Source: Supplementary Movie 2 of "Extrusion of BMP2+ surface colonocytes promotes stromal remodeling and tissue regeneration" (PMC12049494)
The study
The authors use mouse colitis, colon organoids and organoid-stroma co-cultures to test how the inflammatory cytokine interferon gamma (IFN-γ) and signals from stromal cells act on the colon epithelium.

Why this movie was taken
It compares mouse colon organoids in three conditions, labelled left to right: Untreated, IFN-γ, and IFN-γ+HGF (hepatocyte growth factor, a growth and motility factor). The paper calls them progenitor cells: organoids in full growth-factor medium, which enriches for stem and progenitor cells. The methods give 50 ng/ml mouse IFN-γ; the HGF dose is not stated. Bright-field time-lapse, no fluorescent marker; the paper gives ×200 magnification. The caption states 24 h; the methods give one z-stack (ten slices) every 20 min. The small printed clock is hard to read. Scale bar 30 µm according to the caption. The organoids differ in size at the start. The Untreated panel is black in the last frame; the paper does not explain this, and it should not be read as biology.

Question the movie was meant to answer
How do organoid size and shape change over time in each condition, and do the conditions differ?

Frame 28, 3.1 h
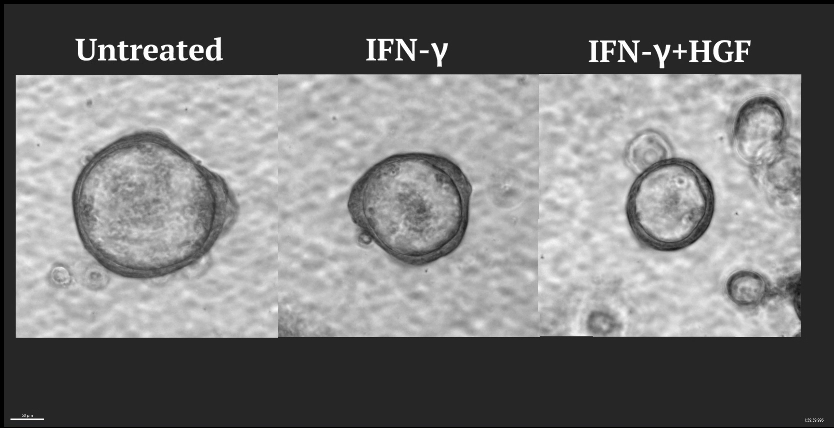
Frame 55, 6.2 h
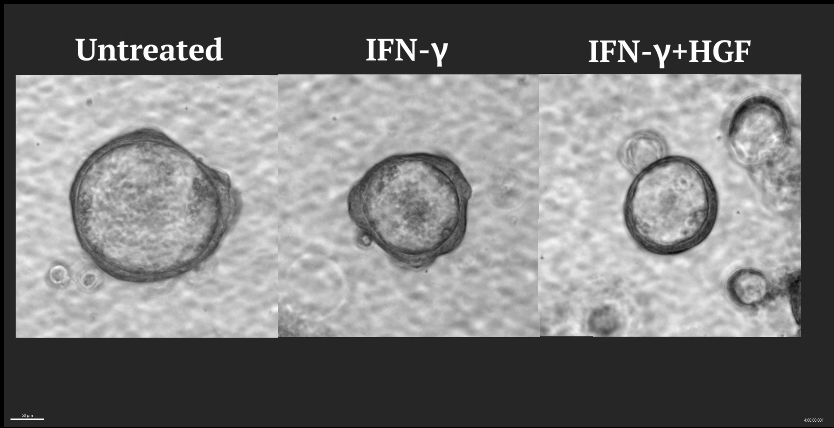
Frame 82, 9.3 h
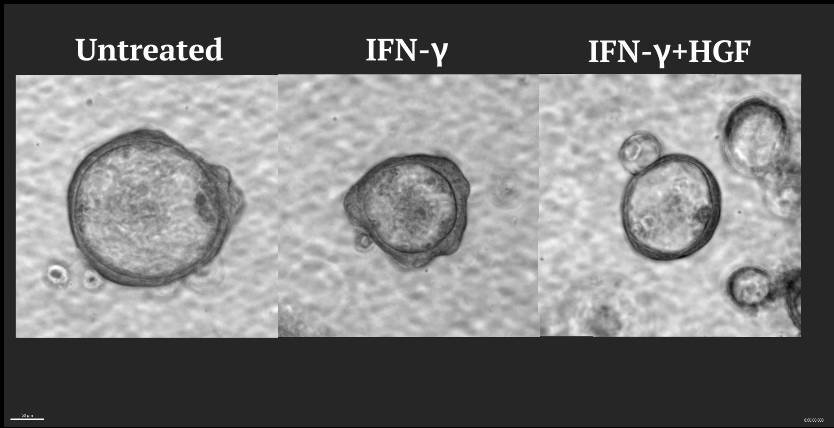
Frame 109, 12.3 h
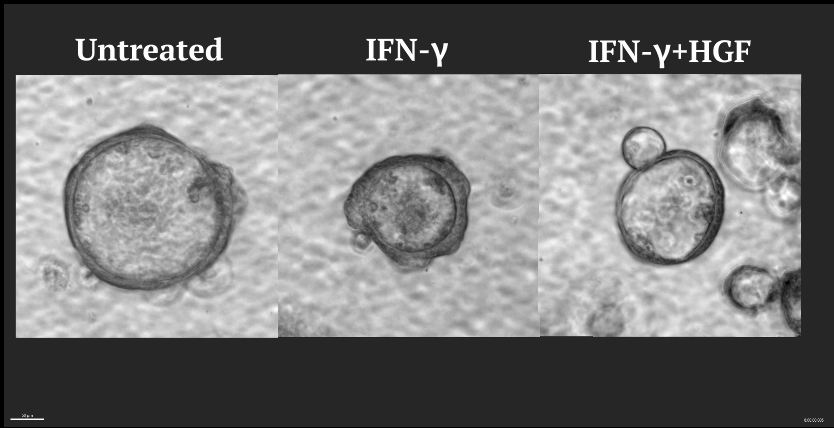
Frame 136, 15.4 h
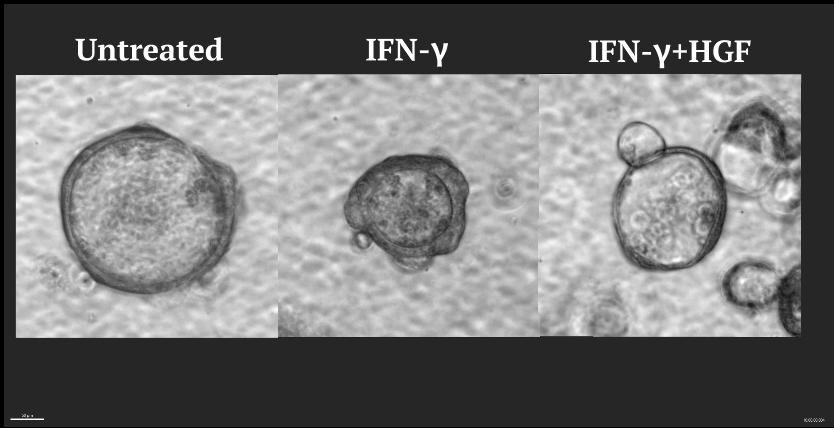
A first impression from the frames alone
The lumen shrinks while the outer span holds: passive deflation alone does not balance the volume. The frames show a nearly constant outer span from about 3 h, while the visible lumen loses at least a fifth of its diameter (earlier estimate). For a roughly spherical cyst that would about halve lumen volume. A cyst that only leaked, with constant tissue volume, should shrink outside as its wall thickens. A fixed outer span instead implies that wall tissue gains volume (division without expansion, cell swelling, hypertrophy, inward folding with growth), or that the apparent lumen edge moves for another reason, such as attached debris or expansion along the viewing axis. Inference: the epithelium may be arrested in inflation but not in tissue growth, which differs from the relaxing-wall reading in the earlier notes.

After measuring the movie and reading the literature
IFN-γ organoid's lumen shrinks, outer size holds
In 1 of the 3 IFN-γ-treated mouse colon organoids filmed for this paper, the outer size holds for about 20 hours while the fluid-filled centre narrows by about a third and the wall more than doubles in thickness; the taller cells are already in the paper, and whether tissue volume truly rises is untested because no depth images are shown.

What is missing comes first. The claim that deflation 'does not balance the volume' needs depth data, cell volumes and a drained control. None is shown. It also does not repeat: 1 of 3 IFN-γ progenitor organoids in the paper's movies has this pattern.

An epithelial cyst that only loses fluid should shrink outside as its wall thickens. One whose tissue grows can close from inside. In the Movie 2 organoid the outside holds: area changes by +5% from about 3 h. The apical surface moves in on every side, from about 44 to 28 µm radius. Moving the tracing anchors by up to 8 px leaves the end value at 27-28.5 µm. The wall goes from about 10 to 27 µm. The line is sharp, with debris inside it and striated tissue outside. So the observation is real, and larger than the first reader said.

For a sphere, lumen volume falls to a quarter and wall volume rises 1.9-fold (1.3-3.0); a wall of constant volume would give an outer radius about 16% smaller. The lower end is modest, a cruder outer trace gives 1.7-fold, and flattening to roughly half the width could remove the gain. I put a real gain of at least 30% at 0.6.

The other organoids differ. Movie 1: slow inflation with the wall going from 9 to 15 µm. Movie 3: collapse from outside, mostly within six frames, which shows what deflation looks like. Wall thickening is shared by the 2 organoids where it can be measured; the static outside is not.

The paper holds the core: Fig. 6c plots cell length, about 13 µm untreated and 24 with IFN-γ, Fig. 6b prints these frames, and Fig. 5a plots smaller diameters at 48 h. One mismatch: IFN-γ+HGF cells are about 20 µm in Fig. 6c, but the wall in this movie's HGF panel is about 7 µm. 'More columnar' cells under IFN-γ were reported in PMC7995094. A cytokine mix enlarges the lumen in small-intestinal organoids (PMC12920202), so direction depends on context.

Seen: static outline, shrinking lumen, thick wall, one organoid. Inferred: taller cells as the main cause. Untested: volume gain, division, hypertrophy, fluid uptake. I withdrew a comparison of wall growth between conditions in Movie 2, because control inner edges depend on the anchors. 'Arrested inflation but not tissue growth' stays a hypothesis, resting on this organoid and one pair in Movie 1. The visible effect is mostly the known IFN-γ shift to tall colonocyte-like cells.

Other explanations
1. Leak or reabsorption at constant tissue volume, isotropic. Against: outer radius should be 0.84 (0.75-0.93) of that seen; 0.1.

2. Constant tissue volume with flattening along the viewing axis. For: it needs only an outer z half-axis of about 31 µm (pole wall unchanged) against 55 in-plane. With a pole wall as thick as the side wall, the lumen would have to close. Against: centre darkens from 0.70 to 0.45 of background, though shed cells also darken it. Not tested; 0.2.

3. Apparent lumen edge is packed debris. Against: continuous sharp line, striated wall outside. For: shed cells do fill the lumen; 0.05.

4. Folding or budding with a gel-pinned outline. Bumps are seen; a contributor. With the 25th-percentile outer radius wall gain is still x2.2; sole cause 0.1.

5. If tissue is gained: residual division, hypertrophy, or uptake of luminal water. None can be separated in bright field; EdU is about 14% against 39% (Fig. 6d plot), so division is reduced, not absent.

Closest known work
- PMC12049494 (source; opened by passages and figures): same movie; thickening given as cell length; no time course of lumen, wall and outer size.
- PMC7995094 (opened by passage) is the nearest outside paper: IFN-γ makes human and mouse colon organoid cells more columnar (length quantified in human), with less proliferation in mouse. Fixed images only.
- PMC12920202 (opened by passage): TNFα, IL-1β and low-dose IFN-γ on mouse small-intestinal organoids; lumen fraction RISES and epithelium flattens, blocked by bumetanide. Opposite direction; other tissue and mix.
- PMC11999871 (opened by passage): enterocyte-driven lumen loss and, citing earlier work, osmotic swelling of villus cells in budding organoids; no IFN-γ.
- PMC4405000 (search result only): IFN-γ lowers aquaporin-1 in a mouse colonic line.
Left as new: only the live time course in which outer span holds while lumen falls, in one organoid.

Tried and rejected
- Anchor-free apical tracing: jumped to the outer rim at upper left and would have shown much less shrinkage (44.9 px at the end); rejected on the overlay.
- First Movie 1 traces: wrong anchors; replaced by a check.
- Polar outer trace: misses the left bulge late on; threshold masks used. It would give a slight outer fall and wall x1.7.
- Comparing wall gain between conditions in Movie 2: withdrawn after the anchor test.
- Using Fig. 6c as full validation: weakened, because the HGF wall does not match.
- Printed clock illegible: 47 images over a nominal 24 h is about 30 min each, not the 20 min in Methods; times are nominal.

